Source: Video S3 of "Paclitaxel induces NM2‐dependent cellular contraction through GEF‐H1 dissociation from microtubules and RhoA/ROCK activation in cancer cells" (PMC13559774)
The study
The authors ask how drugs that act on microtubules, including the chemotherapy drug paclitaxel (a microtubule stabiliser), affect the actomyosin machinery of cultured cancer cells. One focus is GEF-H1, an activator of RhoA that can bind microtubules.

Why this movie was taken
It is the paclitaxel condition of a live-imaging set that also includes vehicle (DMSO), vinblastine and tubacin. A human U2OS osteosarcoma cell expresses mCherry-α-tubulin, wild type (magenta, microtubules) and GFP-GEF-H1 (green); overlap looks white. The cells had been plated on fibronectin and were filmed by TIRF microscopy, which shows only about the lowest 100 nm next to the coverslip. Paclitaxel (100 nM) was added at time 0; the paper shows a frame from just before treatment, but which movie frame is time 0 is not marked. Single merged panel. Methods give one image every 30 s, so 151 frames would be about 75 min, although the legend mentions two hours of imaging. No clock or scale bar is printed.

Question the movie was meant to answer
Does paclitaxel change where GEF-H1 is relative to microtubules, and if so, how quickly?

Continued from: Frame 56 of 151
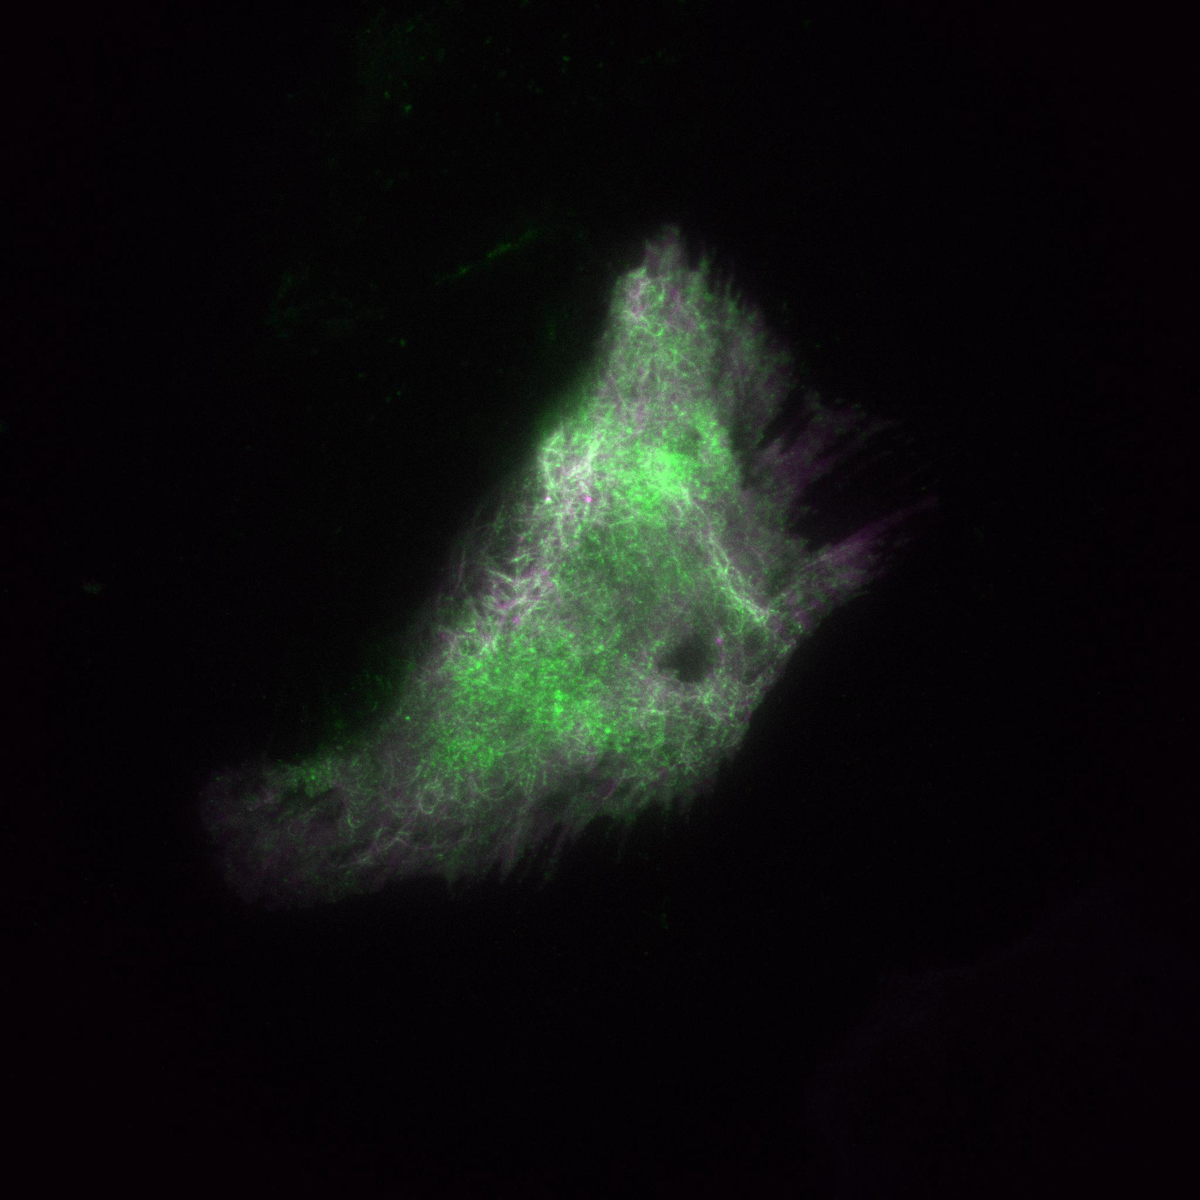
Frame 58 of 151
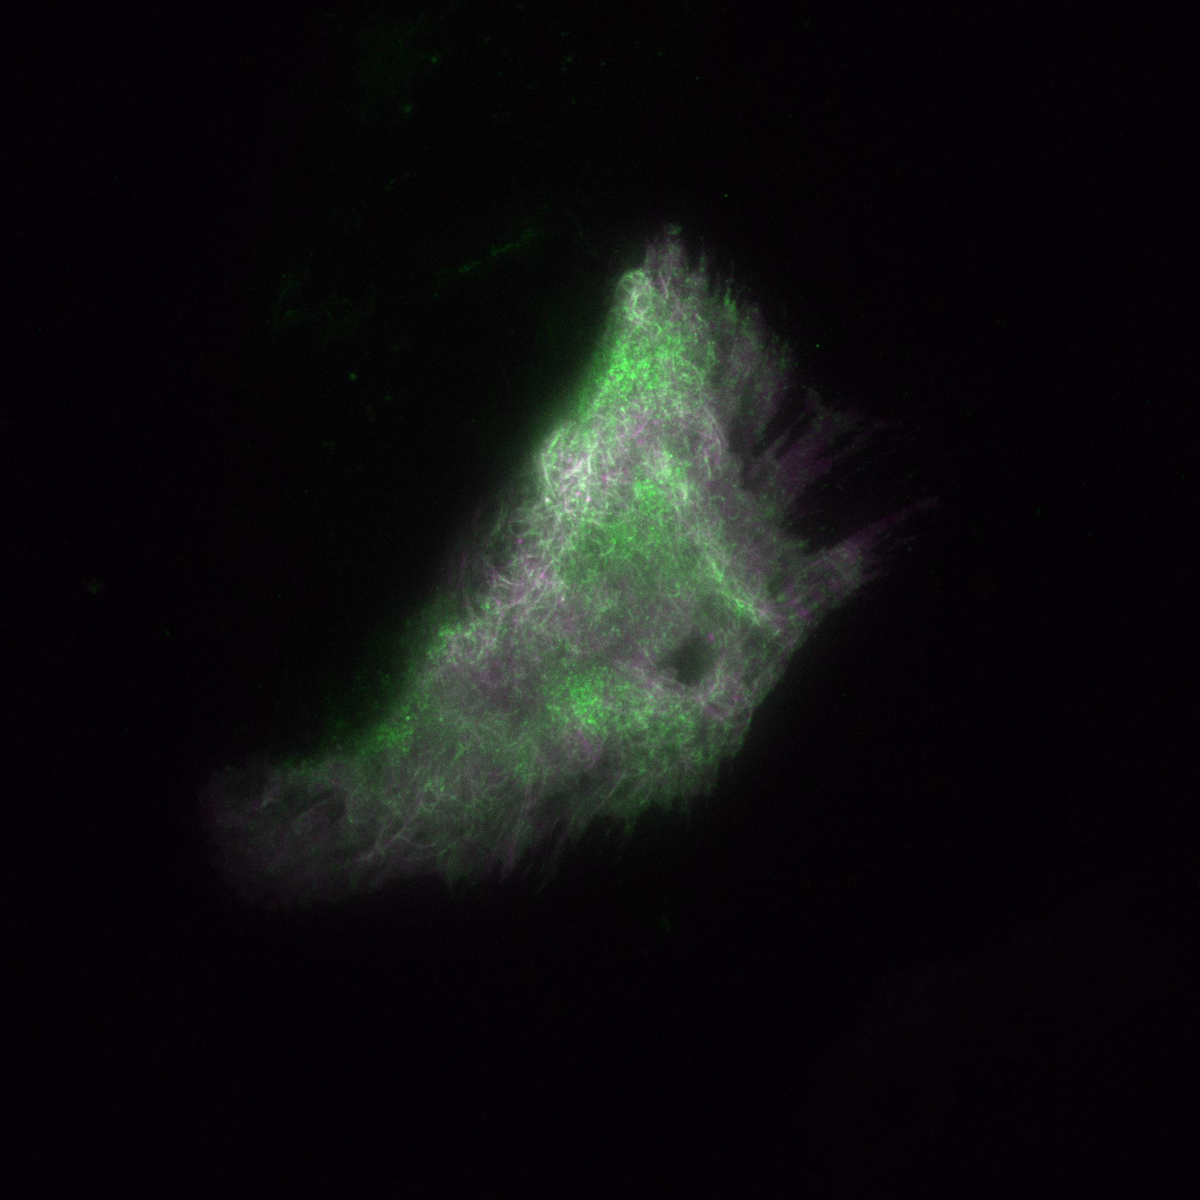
GEF-H1 switches off across the basal cortex and then returns in a different pattern, about 14 recorded minutes after paclitaxel. The broad tail-base patch and the one where the narrow end joins the body both vanish within 30 seconds, uncovering microtubules that mostly still carry GEF-H1. Some beside the void are rich in tubulin but poor in GEF-H1, which fits partial loss from persisting lattice. In the next frame, grainy GEF-H1 fills the narrow end, while smaller patches appear in the centre and below the void.

The tail base refires only at its void-facing edge and along its margin; the middle of the former patch stays quiet, so its alternate-frame rhythm now moves around in space. Probably the strongly activated cortex is still inhibited while its borders have recovered, or a wave has moved outward; 30-second sampling cannot separate these.

Tubulin shows no matching surge, and the outline remains essentially unchanged over this minute.

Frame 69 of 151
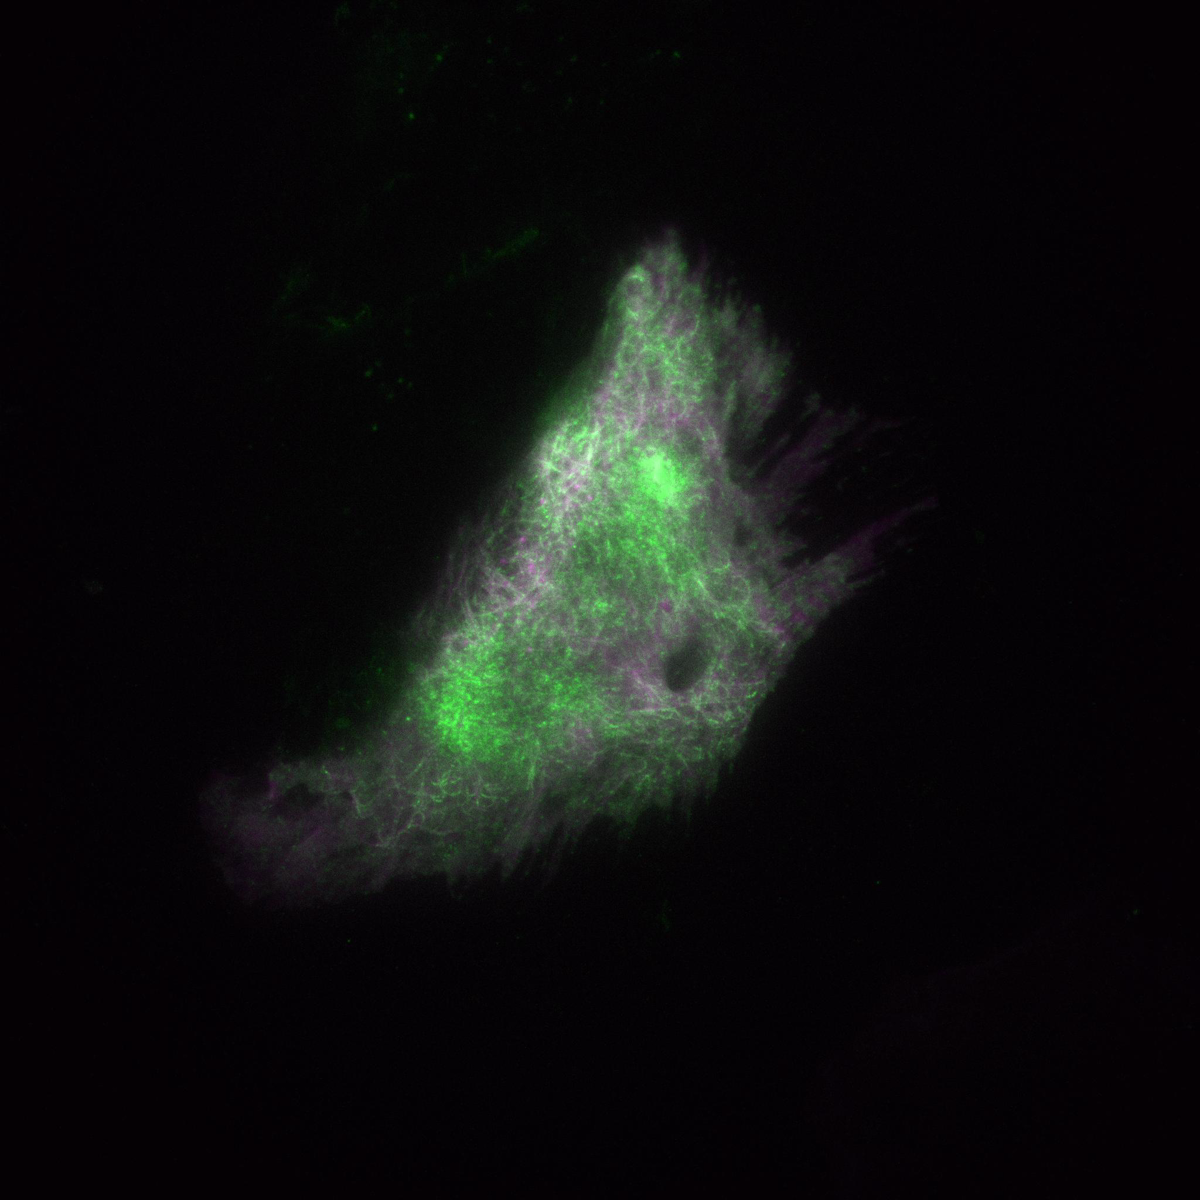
Paclitaxel-treated cortex keeps firing GEF-H1 pulses about 20 recorded minutes after drug addition, so this is a sustained excitable state rather than a brief shock response. At frame 60 GEF-H1 fills an arc from the narrow-end junction to the void; 30 seconds later it has gone and GEF-H1-coated microtubules are resolvable there again. The centre later refires as a compact, intense patch at frame 67, the narrow end follows at 68, and by now a smaller patch lies toward the narrow end while the tail base fills broadly.

The tail base keeps a beat of about a minute but slips phase once. Its margin is active at frames 58, 60 and 62, then the patch appears again at 63, shifted bodyward, and the region fires at 65, 67 and 69. A noisy local oscillator or successive passing waves would both do this, and 30-second sampling could hide a faster rhythm.

Some microtubules along the body margin are tubulin-rich but GEF-H1-poor, while others remain coated, so release is still partial. Basal contact is now about a tenth smaller than at the start, mostly because the lateral edge has withdrawn to spikes, so retraction or lifting is slow and local.

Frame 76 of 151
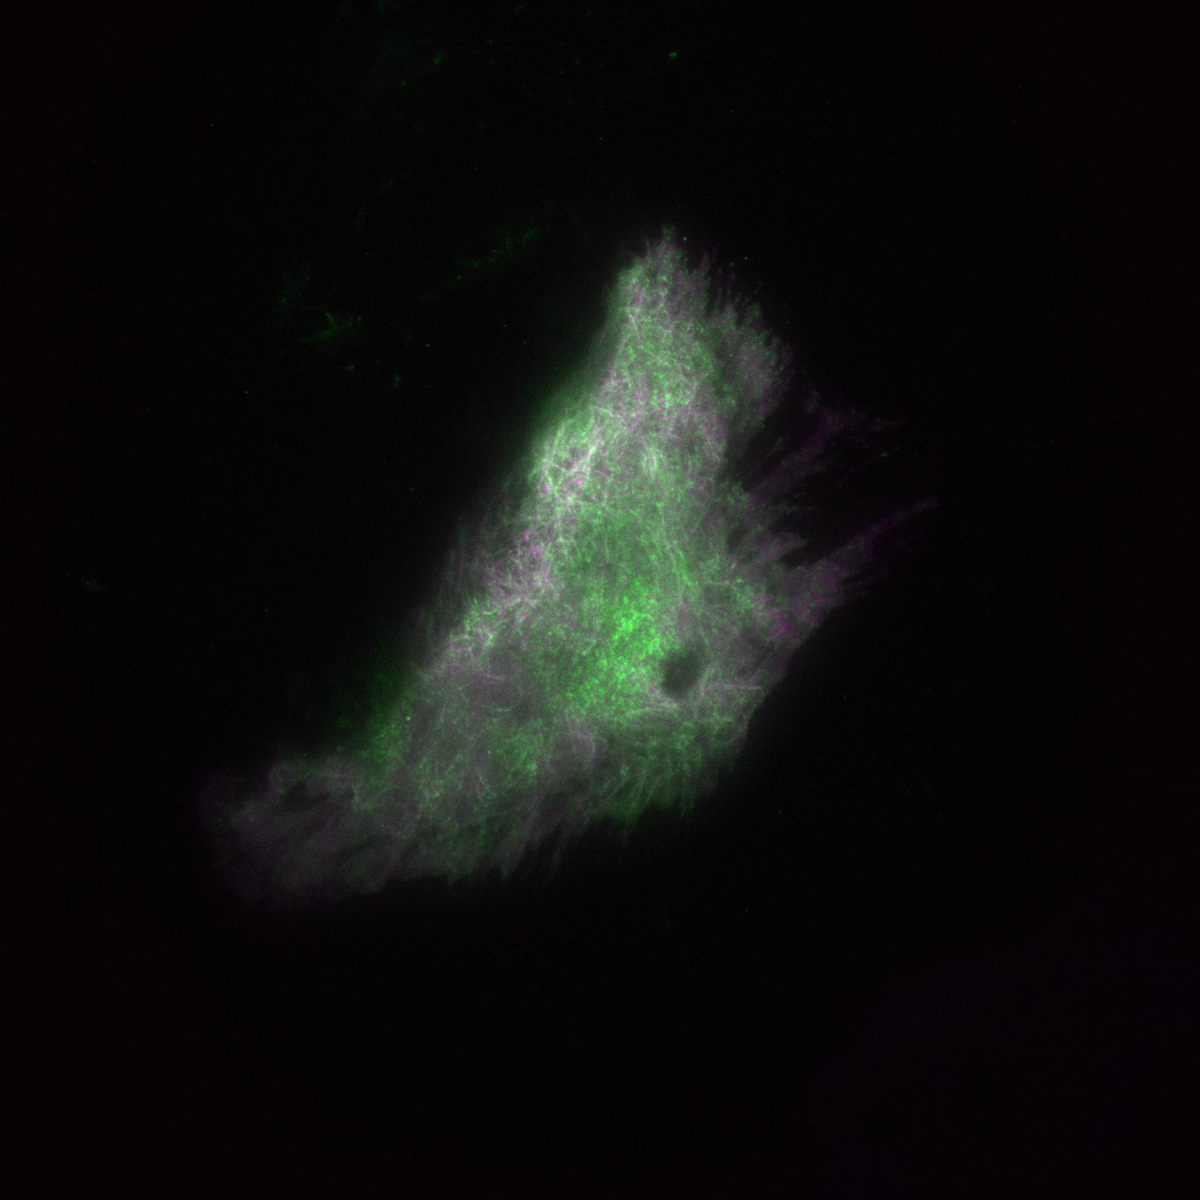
GEF-H1 recruitment has begun to alternate between opposite regions of the cell base, about 23 recorded minutes after paclitaxel. The narrow end and tail base recruit GEF-H1 together at frames 73 and 75, weakly at the tail base the first time, while the cortex on the body side of the void is quiet. At frames 74 and 76 that cortex fills and both ends largely empty. Waves running between neighbouring sites, or competition for a shared mobile pool, could produce this antiphase. Two cycles sampled every 30 seconds cannot separate them or exclude a faster rhythm.

Before this, the tail-base pulse of frame 69 faded by frame 70 while a small patch lit beyond the void. At frame 71 the tail base fired again, further tailward, together with a separate patch in the body. Recently active cortex being briefly inhibited would explain why the patch returns beside its former place.

GEF-H1 still coats microtubules along the body margin, while tubulin does not pulse with the patches, so release remains partial. The outline has hardly changed over this interval.

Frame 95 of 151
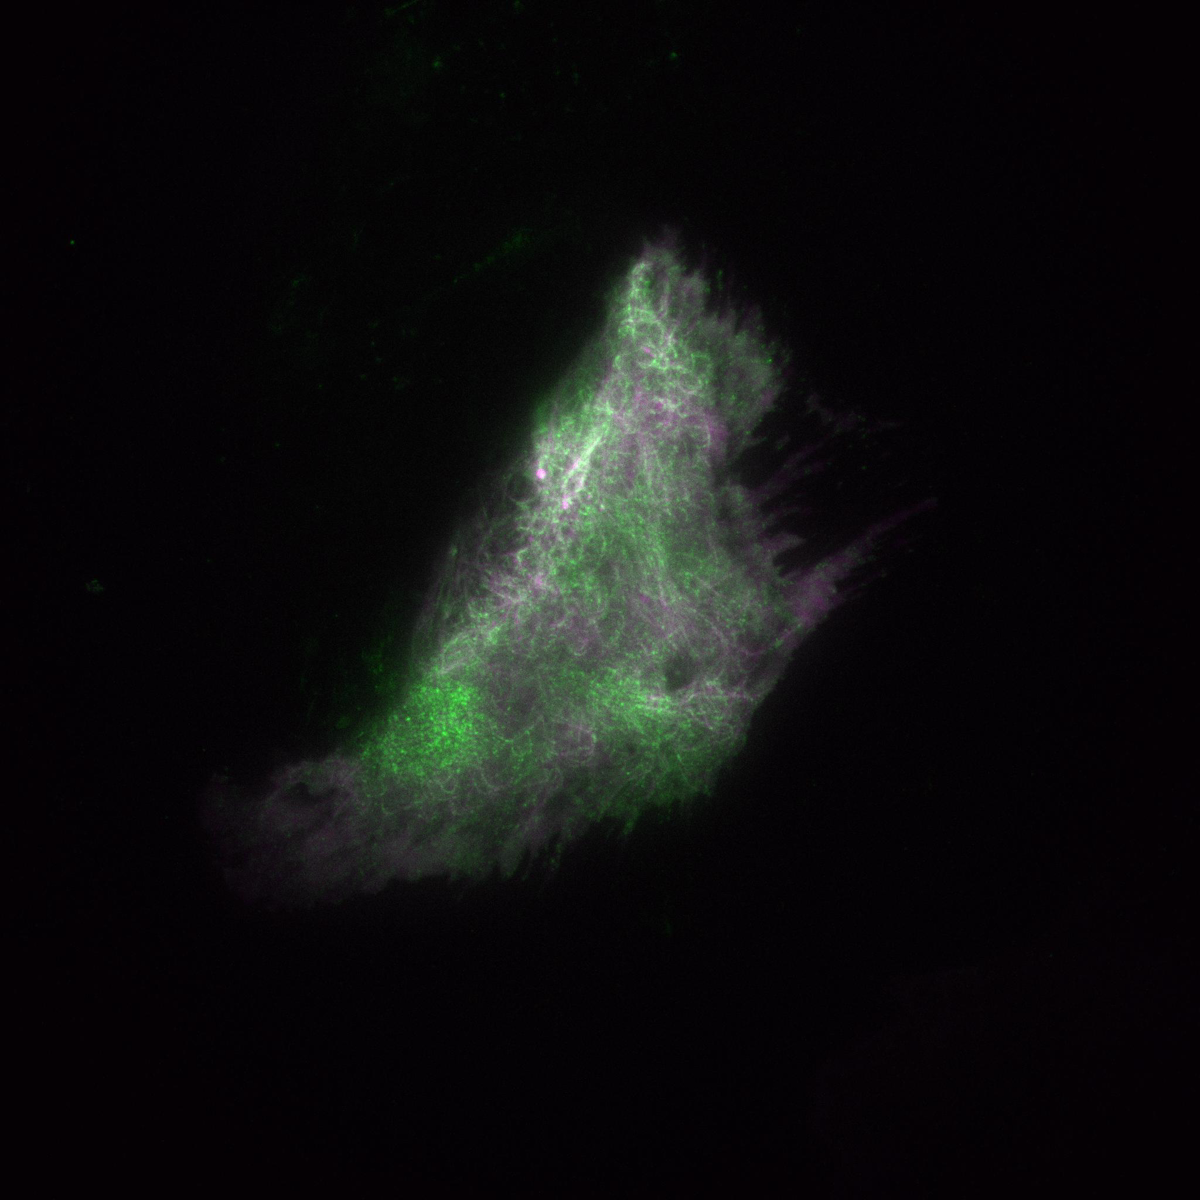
GEF-H1 keeps visiting and leaving the basal cortex about 33 recorded minutes after paclitaxel, with pulses somewhere in nearly every frame, so the excitable state shows no sign of running down. GEF-H1 fills the narrow-end junction (79), centre (81), body toward the tail base (82), centre to void (83), a broad body patch (85), centre and narrow end (86), the rim of the void (92), body (93), centre (94) and now the tail base. Successive patches often lie in adjoining cortex, as waves would, but 30-second steps cannot connect them with certainty. The tail base has lost its one-minute beat: it fills strongly only at frames 85 and 95, with marginal flickers between.

The microtubule array is changing more slowly. Filaments look more looped in the narrow end, and a thick GEF-H1-coated bundle has become prominent along the body margin opposite the lateral edge. Stabilised polymer that is bent and gathered by motors or cortical flow probably explains this. Below the narrow end a zone is tubulin-rich and GEF-H1-poor between pulses, but it already had relatively little GEF-H1 before the drug, so it need not be new release.

Release remains partial. The lateral spikes are thinner and basal contact is slowly shrinking, about 12% below the start.

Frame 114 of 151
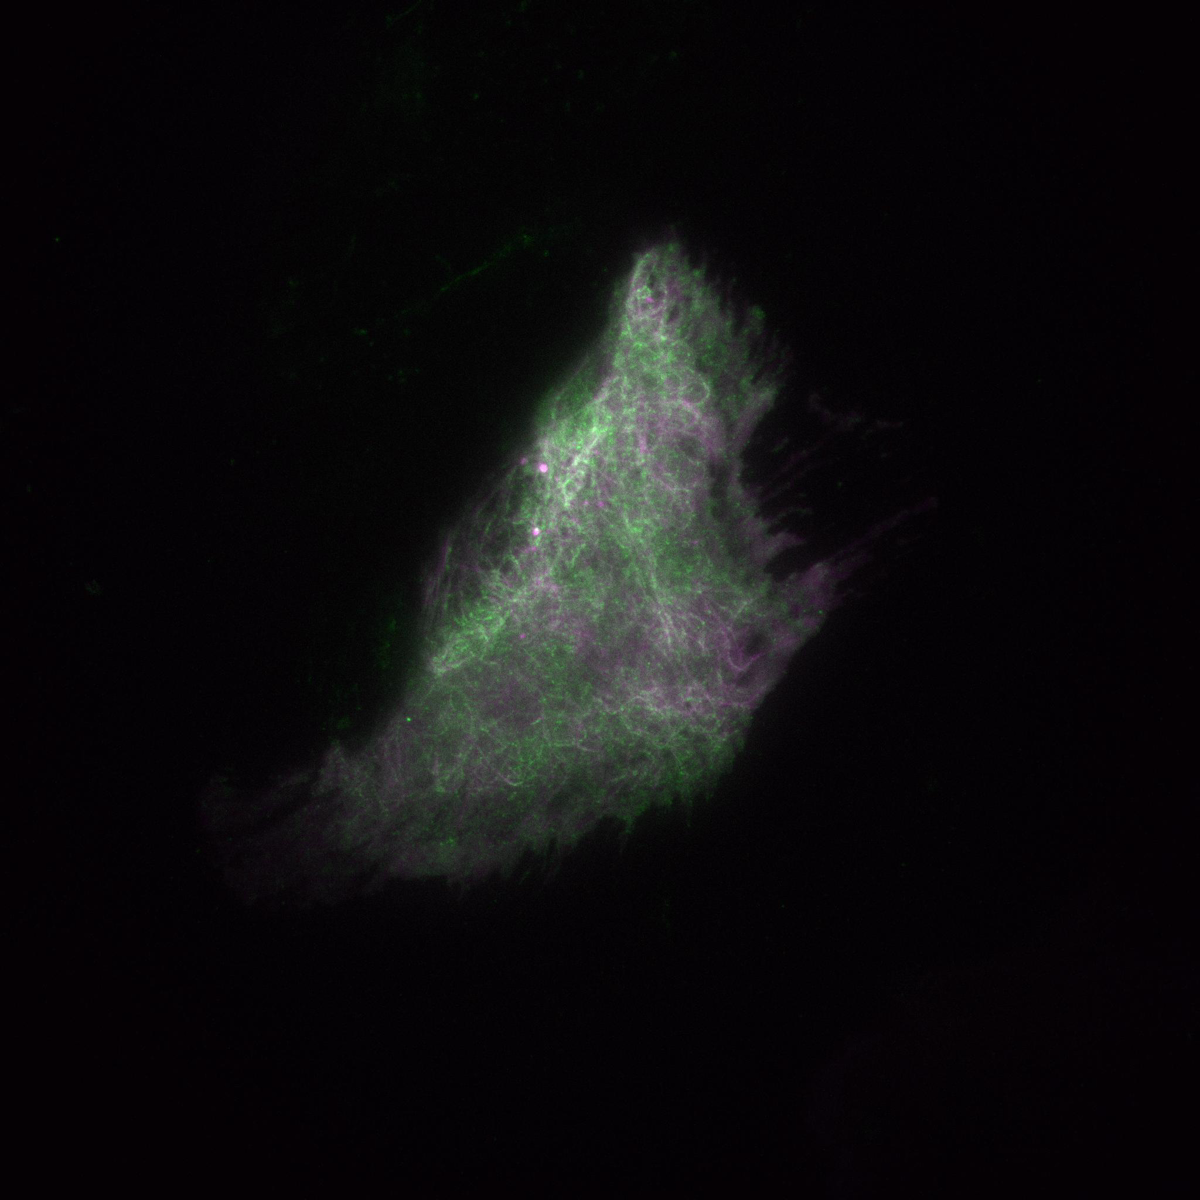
GEF-H1 is still pulsing strongly at the basal cortex about 42 recorded minutes after paclitaxel, although this frame falls in a lull. The centre fills at frame 97 and the narrow end with the tail base at 98; the tail base refires at 100, the centre at 101 and the body at 102 and 104. After a quiet minute (105, 106) a chain lights from the narrow-end junction to the void side at 108. The centre and tail base fire at 112, and the narrow-end junction with the void side at 113. Such quiet frames are no commoner than chance would give if the sites fired independently, so they need no cell-wide switch. The narrow end has repeatedly followed the centre by one frame (46-47, 67-68, 97-98, 112-113), which favours a wave running from centre to narrow end.

As patches clear, GEF-H1-coated filaments reappear, notably along the body margin opposite the lateral edge, while others around the void side are relatively tubulin-rich and GEF-H1-poor. Release remains partial. Microtubules curl into clearer loops near the narrow end, probably bent by motors or cortical flow.

The old void is filled or displaced, the lateral spikes thin, and the tail dims and narrows: basal contact is about 15% below the start. Local retraction or lifting out of the TIRF layer could explain this.

